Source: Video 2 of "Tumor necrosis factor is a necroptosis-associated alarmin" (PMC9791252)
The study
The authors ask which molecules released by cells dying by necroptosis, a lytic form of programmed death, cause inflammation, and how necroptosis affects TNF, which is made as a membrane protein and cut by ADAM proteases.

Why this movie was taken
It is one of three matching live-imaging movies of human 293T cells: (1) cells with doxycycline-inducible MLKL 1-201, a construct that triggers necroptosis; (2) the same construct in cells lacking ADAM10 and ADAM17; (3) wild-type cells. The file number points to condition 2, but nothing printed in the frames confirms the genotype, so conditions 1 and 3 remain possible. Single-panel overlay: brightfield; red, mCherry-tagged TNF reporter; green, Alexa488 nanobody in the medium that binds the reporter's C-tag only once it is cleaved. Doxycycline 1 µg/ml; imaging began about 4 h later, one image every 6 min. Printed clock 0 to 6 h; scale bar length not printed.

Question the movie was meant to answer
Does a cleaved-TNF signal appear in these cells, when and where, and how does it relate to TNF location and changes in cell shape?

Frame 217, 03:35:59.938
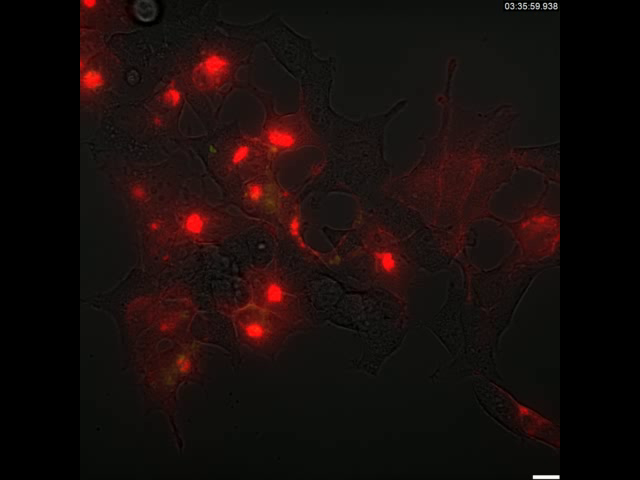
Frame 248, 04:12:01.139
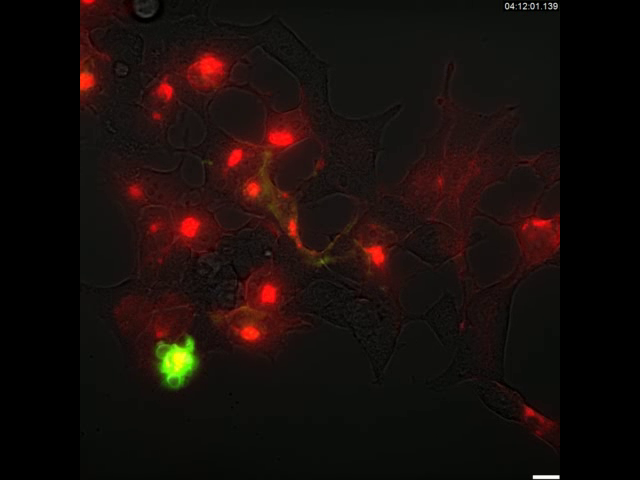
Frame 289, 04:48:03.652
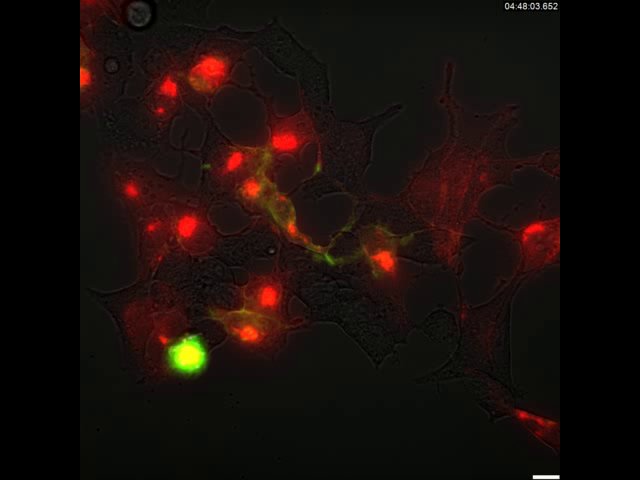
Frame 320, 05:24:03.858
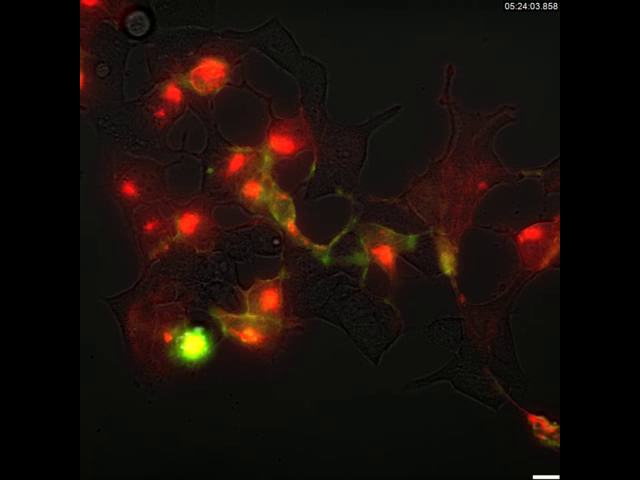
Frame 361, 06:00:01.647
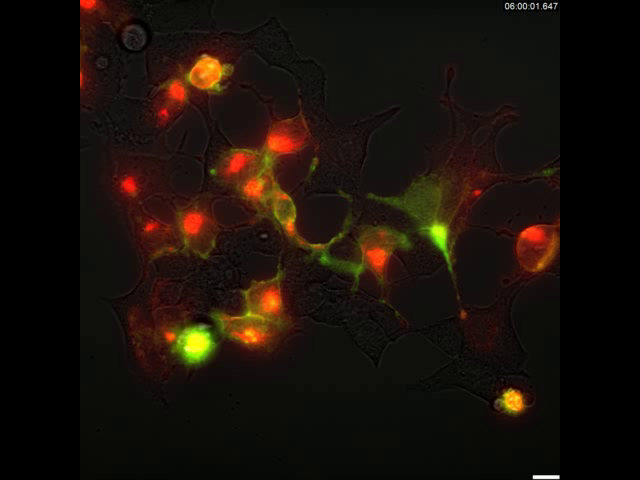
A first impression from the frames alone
A cell with little visible TNF-mCherry binds nanobody strongly, beside a neighbour with more mCherry and almost no binding. Seen: nanobody appears at the stalk around 5:00, is strong by 5:42 and fills a flat body and side process by 5:54 to 6:00, while mCherry there hardly changes. The overlapping dim cell keeps more mCherry and stays nearly negative, with a sharp boundary. Inference: binding does not follow total TNF. This cell may have most of its TNF cut or exposed at the surface, may be admitting nanobody through a leaky membrane while still spread, or may be a reporter-poor neighbour that captured tag-bearing TNF made elsewhere. The spread shape makes it a possible case of permeabilisation or shedding without rounding.

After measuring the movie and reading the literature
Spread cell rapidly exposes cut TNF; neighbour does not
In about an hour, one still-spread cell became strongly labelled for cut TNF while an overlapping cell with about as much TNF stayed almost unlabelled, which fits the cell-by-cell switch in TNF cutting that the authors describe, here probably in their no-necroptosis control.

The deciding tests, a death dye, an uncleavable reporter and another hour of recording, are absent, so cause and fate are untested. What is seen is one cell beside one neighbour.

The contrast is real. In the flat body nanobody rises from 1-2 to about 47 display units between 312 and 360 min while mCherry goes from 36 to 41. The overlapping dim cell has slightly more mCherry (45) and reaches 6. Two parts of the description fail. The stalk is not mCherry-poor or stable: its red peak climbs from 55 to 197 as it narrows, starting with or just before the green. And the border is graded, with the dim side rising in the last frames.

The likely biology is ADAM cleavage of the cell's own reporter. Tag and mCherry both stay on the membrane fragment, while the released cytokine carries neither, so capture of soluble TNF cannot explain it. Blebbing mCherry-filled cells in Video_1 bind nothing, so leakiness alone does not either, though entry to already-cut internal fragments is not excluded.

Is it early death? Among ten measured boxes, the stalk's fastest gain (128 units per 18 min) falls with the 3 of 3 rounding or blebbing cells (69-185), not with the 5 of 5 slow boxes (19-28); the flat body (51) is between. The lower-left cell was green and flat before it rounded, beside a dark mCherry-positive neighbour. In Video_3, 6 of 6 followed cells turned green while spread and 5 of 6 rounded. Against this, one stayed flat over 200 min, and here only 1 of 3 rounding cells shows clear bright-before-round order. I put early death at about 60% and a surviving strong shedder at about 25%.

The nearest paper is the source itself, which shows C-tag jumps beside nearly flat mCherry (Fig. 5B) and a spread positive cell that rounds about 42 min later (Fig. 5C). The core phenomenon is not new. What is left is the setting. Fig. 5A's ADAM-null panel matches Video_1 and its MLKL1-201 panel matches Video_3, so by elimination this movie is probably the WT control, although I could not find the control crop in it. The paper calls control gain only gradual. Here the five slow boxes obey that, but three rounding cells and this stalk do not. Background death in a transfected control would suffice, in line with the authors' view that lytic death in general triggers shedding (Fig. 6). Supplementary Fig. 4 images could not be opened.

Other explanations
1. Strong steady-state shedding in a surviving cell, from different surface delivery or ADAM activity (about 25%). For: five slow boxes show gain in cells that do not round; one Video_3 cell stayed flat and green. Against: the stalk is about 5 times faster than the slow boxes and narrows as it brightens. Untested.
2. Nanobody entering a leaky cell (about 5%). Against: blebbing mCherry-filled cells in Video_1 bind none; the paper puts PI entry on average 53 min after C-tag. Not excluded: a leaky cell exposing already-cut internal fragments; Video_1 cannot test that.
3. Reporter-poor neighbour capturing tag made elsewhere (about 2%). Against: C-tag and mCherry both stay on the membrane fragment and the released cytokine carries neither; the flat body had mCherry (R 36) before binding. Vesicle or membrane transfer is untested.
4. Display, overlap or thickness artefact (about 3%). Explains part of the stalk; not the flat body's 25-fold green rise at constant red.
5. Stalk and flat body are two cells (about 25%, compatible with the above): the stalk passed G 15 at 300 min, the flat body at 330; brightfield cannot separate them.

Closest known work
Nearest: PMC9791252 (source, opened). Same reporter and cells; fast C-tag gain in spread cells with nearly flat mCherry, before rounding. Left as new: one such event, with a dark overlapping neighbour, in a movie that is probably the WT control.
PMC7939438 (opened in part): the C-tag TNF reporter; WT 293T imaged for 7 h, gain depends on ADAM10/17 with equal mCherry across genotypes. Differs: its plotted data are averages of single-cell signals; its Movie S1 was not seen.
Not opened, abstract or opening only: PMC4866515 (phosphatidylserine exposure needed for ADAM17 shedding, including apoptosis), PMC4799595 (CA IX shedding in apoptosis), PMC9881343 (MLKL-linked ADAM shedding in tumours).

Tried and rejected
Proportional rise of both channels: rejected for the flat body, but mCherry does rise in the stalk. Capture of soluble tagged TNF: rejected from reporter design. Non-specific dead-cell binding: rejected from Video_1. Nanobody wholly independent of mCherry: not general, since across reporter-positive pixels at 360 min r=0.59 here and 0.67 in Video_3 (thickness and saturation help). 'Green while spread always leads to rounding': rejected, 5 of 6 in Video_3. Fig. 5A control crop in this movie: not found by eye. Limits: fixed boxes, some holding several cells; saturated display; no raw channels.

